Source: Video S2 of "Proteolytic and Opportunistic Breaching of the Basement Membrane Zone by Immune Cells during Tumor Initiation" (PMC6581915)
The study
The authors use live imaging and correlative light and electron microscopy in translucent zebrafish larvae to ask how neutrophils and macrophages get past the basement membrane zone (basement membrane plus the collagen I layer directly beneath it) to reach the epidermis, where pre-neoplastic cells can arise.

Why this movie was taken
It belongs to the part on otherwise wild-type skin, without induced cancer cells. The matching figure panel is from a 5 days post-fertilization larva. Gray is collagen I-GFP, made by basal epidermal cells; magenta is neutrophils (probably lyz:dsRed; the caption does not give the genotype). It is a single-panel, tilted 3D view of confocal data from the flank. The paper describes collagen I fibers protruding at the myosepta, the boundaries between muscle segments. The clock runs from 00:00:00 to 01:02:54 over 38 frames, about 1.7 min apart if evenly spaced. No scale bar is visible. The field shifts between the first and last frames, so some apparent movement may be drift.

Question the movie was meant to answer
How do neutrophils move, if at all, relative to the collagen I layer and its fibers?

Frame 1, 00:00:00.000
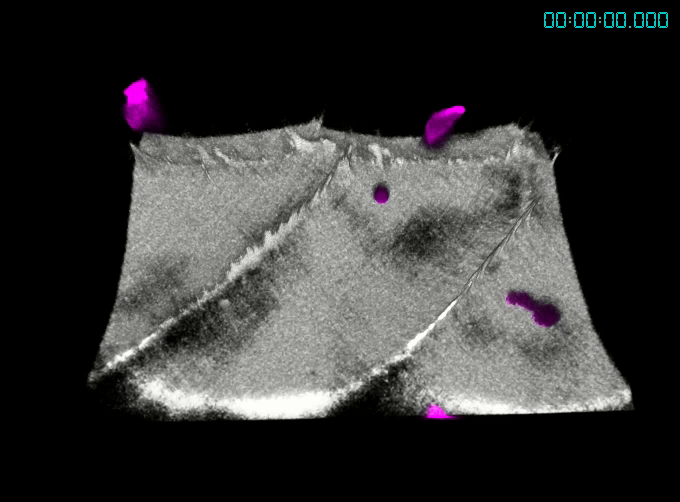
Basal epidermal cells of the larval flank lay down collagen I, and collagen I-GFP shows it here as a nearly continuous sheet under the basement membrane. The sheet folds into two oblique ridges at the myosepta, where fibers project as a comb-like fringe, most clearly midway along the ridge in the close-up. In fish generally, myosepta are connective tissue partitions that carry muscle force, so these fibers probably help anchor skin to the body wall. The darker patches beside the ridges could be thinner collagen or shading from the tilted rendering, and no clear-cut hole is evident.

Neutrophils are amoeboid patrolling cells that in other tissues squeeze through matrix gaps, often without needing to digest them. The movie asks whether they travel along this layer, follow its fibers or cross it in unwounded skin without induced cancer cells.

At the start, a few neutrophils are scattered around the sheet. Two lie by its far margin, one is cut off at the near edge, and one between myosepta is drawn into a lobe and narrower extension, a shape consistent with crawling. A small round signal in the middle segment may be a rounded cell or only part of one. One frame cannot show movement, and the side of the collagen each cell occupies remains uncertain.

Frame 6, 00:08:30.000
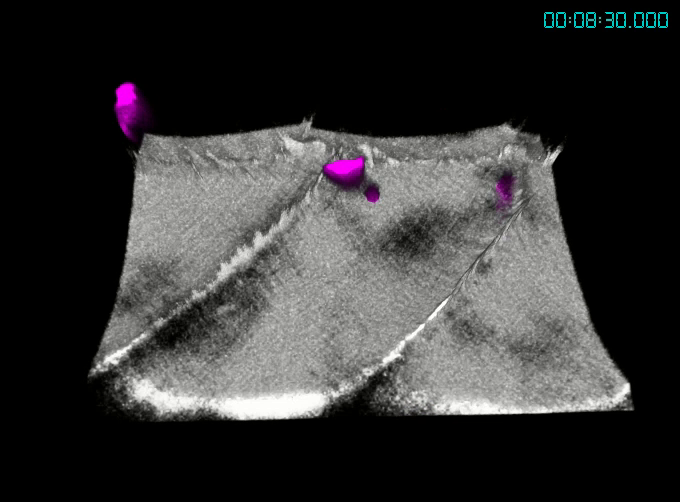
Neutrophils are patrolling this unwounded skin quickly, while the collagen sheet and its myoseptal ridges show no visible opening or remodelling. One cell, apparently the one at the far margin, dims there, reappears in the middle segment by 3:24, sends out a lobe at 5:06 and reaches the upper end of the first ridge by 6:48. It then stays there, compact, so the myoseptal fibers may be slowing it or giving it a hold.

A second cell lay clear of the collagen at the start but is only a speckled sliver by 1:42 and stays partly veiled as it moves up the neighbouring segment. It may be flattening against the sheet or dipping among or under its fibers, but passage to the other face is not shown. Faint signal flanks the second ridge at 6:48, and a patch lies on its other side at 8:30. If this is one cell, it crossed the myoseptal line, probably squeezing by actomyosin-driven shape change. The first cell's flat bright face is probably where the imaged volume cuts it, so it rises well clear of the sheet. The darker patch there predates the second cell's arrival.

The small round signal stays put beside these travellers, so drift cannot explain their movement.

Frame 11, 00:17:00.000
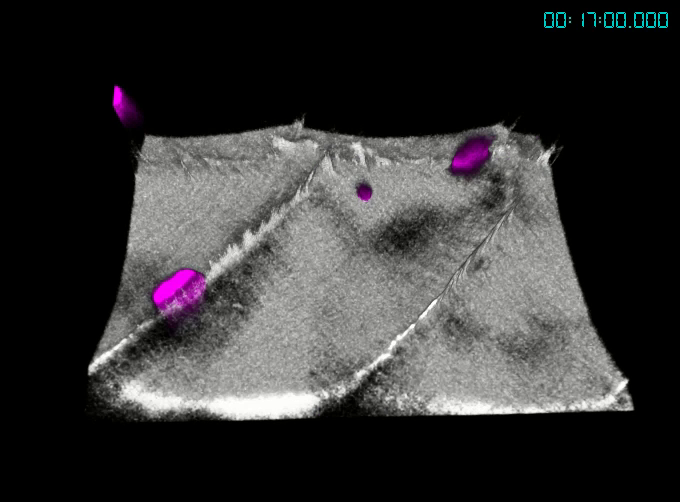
Neutrophils keep patrolling, and one now appears to use a myoseptum as a track. A newcomer at the lower end of the first ridge at 15:18 advances nearly two cell lengths along it by 17:00, to the foot of the comb-like fibers. Collagen speckles veil one side of this cell, so it is probably pressed against the fold or wedged among its fibers, though the tilted view could produce similar overlap. Its flat bright face is probably where the imaged volume cuts the cell, so that face alone cannot tell which side of the collagen it occupies. The ridge beyond it looks unchanged, suggesting it fits existing space rather than degrading matrix. Another neutrophil grazes the near margin at 11:54–13:36; whether it is the same cell is unclear.

The first cell's pause at the ridge was brief: after 10:12 it passes the stationary round signal, reshapes and crosses the segment toward the second myoseptum. It loses its own flat bright face by 13:36, so it has probably changed depth and drawn closer to the sheet. The second cell's signal arches across that ridge's upper end at 10:12, then only a speck remains at the margin, so it probably turned back and left.

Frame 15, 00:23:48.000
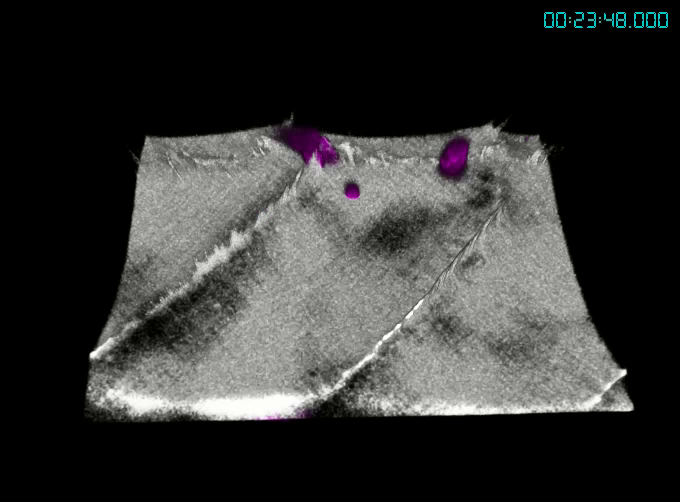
The neutrophil that began climbing the first myoseptum follows it to its upper end, which strengthens the case that these ridges guide migration. It glides beside the comb-like fibers at 18:42, stretches along them at 20:24 and reaches the far margin by 22:06. Its steps shrink from about 1.4 to 0.7 of its own length per frame as it lengthens; foreshortening toward the far margin could explain part of that, and fiber grip the rest. Fibers lie in front of its flank, and its trailing edge is notched into prongs around them, so it is probably threading between fibers while myosin contraction pulls the rear free. By 23:48 it straddles the ridge's end, its main body leaning toward the first segment while its prongs still hook around fibers on the middle-segment side. The fringe behind it still stands, which argues against much digestion of matrix.

The neutrophil near the second myoseptum's upper end changes shape but barely travels, so it is probing locally rather than patrolling. The round signal shows only the sheet's slight drift.

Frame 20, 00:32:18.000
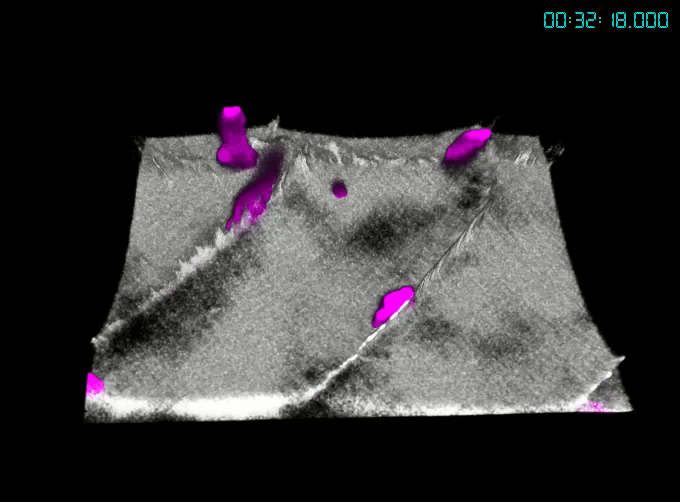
Neutrophils are now using more than one myoseptum as a track, so guidance by these ridges looks like a repeated behaviour. A neutrophil lying in the middle segment near the foot of the first myoseptum at 27:12 is apparently on the ridge's other flank by 28:54, with faint signal left behind, so it probably slipped across the foot. It reaches the comb-like fibers at 30:36 and nears the upper end by 32:18, following the earlier climber's route. Fibers overlie its flank, and its rear again splits into prongs, as if caught among fibers while the body pulls ahead. The fringe persists after this second passage, favouring squeezing through existing space over digestion.

Another neutrophil climbs the lower half of the second myoseptum between 30:36 and 32:18, and one appears briefly at a third ridge at 30:36. Contact guidance along the ridges probably steers the climbers, though a shared attractant could too.

The earlier climber unhooks from the first ridge's end, runs along the far margin over the first segment and leaves by 28:54. Whether it is the cell there at 30:36 is uncertain. The prober at the second ridge's upper end lengthens only at 32:18.

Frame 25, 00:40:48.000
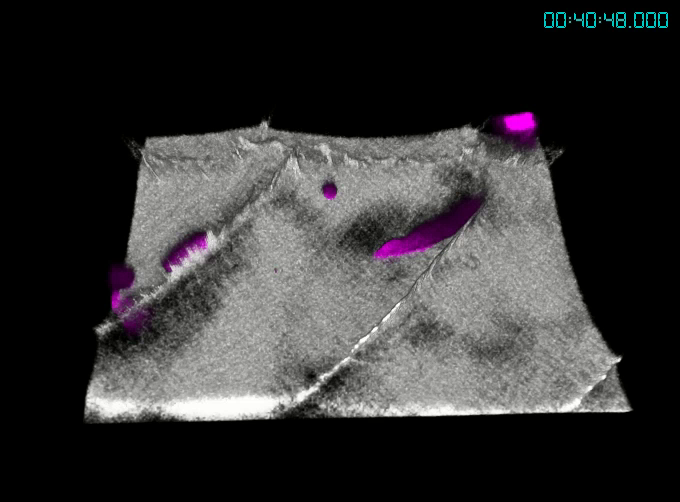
Neutrophils keep using the myosepta as tracks, but the ridges guide rather than confine them. Two cells reach the lower first ridge by 34:00–35:42 and then part. One sits over the comb-like fibers at 35:42, hiding them, then leaves the ridge. It crosses the middle segment with a narrow trailing tail at 39:06 and stretches to the second ridge by 40:48. A tiny neutrophil-marked speck now lies where that tail ended, probably a membrane fragment torn from the rear and held by the matrix, though a pinhole showing signal is possible. The fringe the cell had covered still stands, which argues against extensive digestion.

The other stays on the ridge, its flank increasingly barred by fibers, and advances only about half a cell length per frame. Earlier climbers were faster here, so it is probably wedged among the fibers and gripped by them, although pausing to probe is possible.

The second-ridge climber reaches the far margin by 37:24 and moves along it. The earlier first-ridge climber turns back along that margin and apparently leaves, repeating its predecessor's turn. At the first ridge's foot, a newcomer lies mostly on the middle-segment side at 39:06 and flanks both sides at 40:48, probably one cell squeezing across.

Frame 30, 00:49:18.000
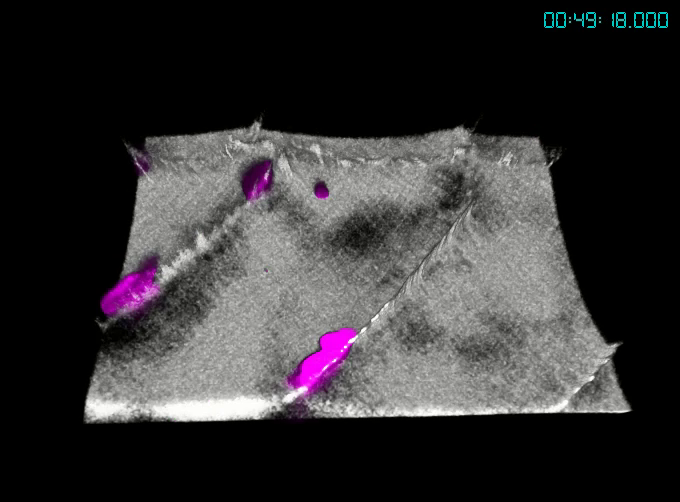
Neutrophils keep entering the myoseptal tracks, and the slow climber on the first ridge moves in bursts. It stays among the comb-like fibers until 42:30, jumps most of a cell length by 44:12, creeps until 47:36, then reaches the upper end by 49:18 with fibers crossing its face. This stop-and-go probably reflects fiber grip, released as the cell deforms and its rear contracts, though pausing to probe is still possible. The fringe stands behind it but is thinner than at the start; this thinning is gradual and the second ridge's bright line has dwindled too, so drift in depth explains it better than digestion by this cell.

Another neutrophil seems to skirt the near margin from 45:54, then turn onto the second ridge by 49:18. The collagen line runs across its lobed body, so it is pressed against the ridge or straddling it. A further cell begins at the first ridge's foot. Repeated entry favors contact guidance, without excluding an attractant.

A neutrophil at the second ridge's tip has lobes on both sides of the line at 42:30, and one lies beyond it at 44:12, consistent with the stretched cell crossing, but two cells were nearby. The cell flanking the first ridge's foot is gone at 42:30; one entering the first segment's edge at 44:12 could be it, emerged across. The speck left in the middle segment stays in place.

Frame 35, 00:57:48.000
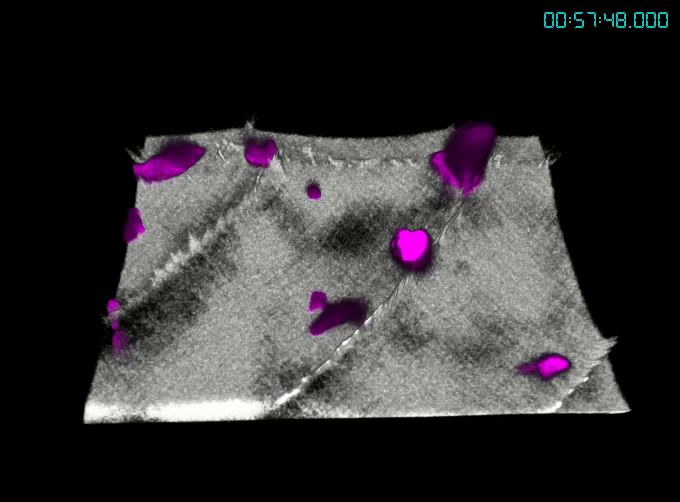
Neutrophils are now traveling the second myoseptum almost in relay, and more occupy the field than before, which could mean local recruitment or just fluctuating patrol traffic. The leading cell advances about a cell length per frame from 49:18 to 52:42, its signal split lengthwise by the collagen line. It therefore probably straddles the fold, squeezing along existing space. It nears the upper end by 54:24, and a cell, probably the same one, spreads across the margin by 57:48, its rear drawn into prongs. The ridge line behind it remains continuous.

A newcomer at the foot from 52:42 has signal on both sides of the line at 54:24, then veers into the middle segment, again showing guidance without confinement. A compact cell appears beside the upper ridge at 56:06 and enlarges in place. Its flat bright face suggests that the edge of the imaged volume cuts it, so it probably entered from outside the imaged depth rather than through the collagen.

On the first ridge, the cell from its foot passes the comb quickly by 51:00, so the fibers do not always slow neutrophils. Another lies on the middle-segment side of that foot at 56:06 and has thinned into a string of signal across the ridge by 57:48, as if squeezing over or through the fold. At 57:48 another neutrophil becomes clear near the third ridge.

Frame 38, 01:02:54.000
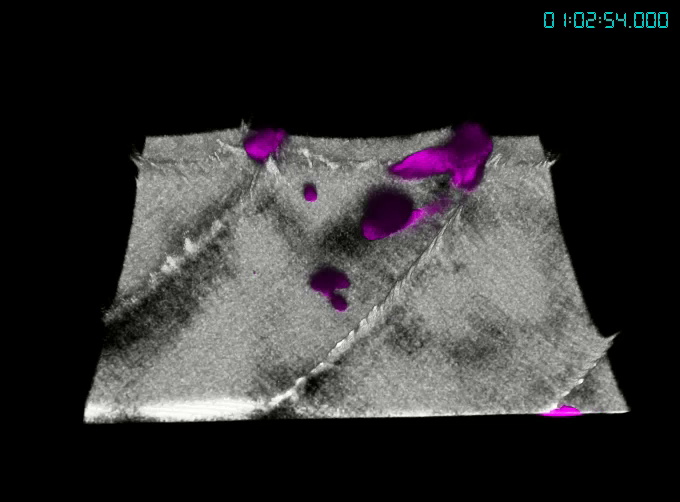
Neutrophils keep shuttling between ridges and segments, and two now give the best evidence that a myoseptum can be crossed. At the first ridge, the cell strung across the foot appears by 59:30 mainly over the first segment, with a faint remnant still on the middle-segment side, so it probably crossed in about two frames.

The lobed cell in the middle segment apparently reaches the far side of the second ridge by 59:30, its rear ragged. At 1:01:12 signal flanks both sides of the line, and by 1:02:54 it lies back in the middle segment, a main body with a small, narrowly joined lobe trailing toward the ridge. Probably one cell squeezed across and back, its link hidden by collagen, though two cells could look similar. No gap remains in either ridge, favoring deformation through or under existing gaps over digestion. Crossing the line still does not prove passage through the sheet.

The compact cell beside the upper ridge climbs it by 59:30, then apparently veers into the segment and, by 1:02:54, trails a tail toward the ridge. Another neutrophil seems to run along the far margin between the ridges. Cells leave as others arrive, yet the field stays busier than in the first half hour, so a modest local gathering cannot be excluded.

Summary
Basal epidermal cells make a collagen I sheet under the skin's basement membrane, and it folds into fiber-bearing ridges at the myosepta. Neutrophils patrol along this layer by amoeboid crawling, constantly reshaping. By 6:48 one cell had apparently moved from the far margin across part of a segment to the first ridge. From 15:18 to 22:06 another climbed that ridge to its upper end, and a second followed its route from 28:54 to 32:18. A third moved in bursts among the fibers from 35:42 to 49:18. Neutrophils also climbed the second ridge, at 30:36–37:24 and 49:18–54:24. Others left the ridges to cross segments, so the tracks guide without confining. Fibers overlay cell flanks, and rears split into prongs, probably as myosin contraction pulled bodies free. Probable crossings of a ridge line occurred at the first ridge's foot (39:06–40:48 and 56:06–59:30) and at the second ridge, where one cell apparently crossed and returned by 1:02:54. No obvious hole appeared after any passage, which favors squeezing over extensive digestion. Neutrophil coverage rose in two waves, at 30:36–40:48 and from 49:18 to the end, so modest recruitment is possible.

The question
The movie answers this partly. It clearly shows neutrophils moving quickly along the collagen layer, often following myoseptal ridges (15:18–22:06, 28:54–32:18, 49:18–54:24), and closely engaged with the fibers, which cross cell bodies at 17:00, 32:18 and 49:18. Crossing of a ridge line is probable, with signal on both sides at 40:48, 57:48 and 1:01:12, but hidden links leave identities uncertain. In this collagen line, myoseptal fibers are known to extend from the sheet deep into the body as tethers (PMC6080847). The fringe stands up on the same side as most visible cells, so these cells probably travel on the body side of the sheet, among the tethers. Passage through the sheet to the epidermal face is not demonstrated, because the tilted rendering mixes depth with overlap and the basement membrane is unlabelled. Contact guidance is the likeliest explanation for the tracking, though a shared attractant remains possible.

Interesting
1. The first ridge's fringe loses about two thirds of its bright fiber area, from a continuous comb at 0:00 to tufts by 1:02:54. Repeated passage might bend or clip fibers. Confidence is low: the loss is gradual, and the second ridge's bright line shrank by half before anything climbed it, so drift in depth or angle is likelier. Registered volumes of ridges with and without neutrophil traffic, or neutrophil depletion, would test it.

2. Successive neutrophils use the same ridge minutes apart. Earlier cells might leave widened paths or attractant. Confidence is high for reuse, low for following. Compare entry intervals with random arrival, then block candidate signals such as LTB4.

3. A tiny neutrophil-marked speck appears at 40:48 where a crossing cell's tail ended at 39:06, and holds its place in the tissue to the end. Migrating cells can leave retraction fibers and vesicles called migrasomes, and mouse neutrophils make them in blood (PMC11251984), so this may be a fragment held by collagen; a pinhole is the alternative. The larger round signal, immobile all hour, could be a bigger remnant or a resting or dying cell. Confidence is high for the speck's timing and place, low for identity. Membrane and death markers, or correlative electron microscopy, would decide.

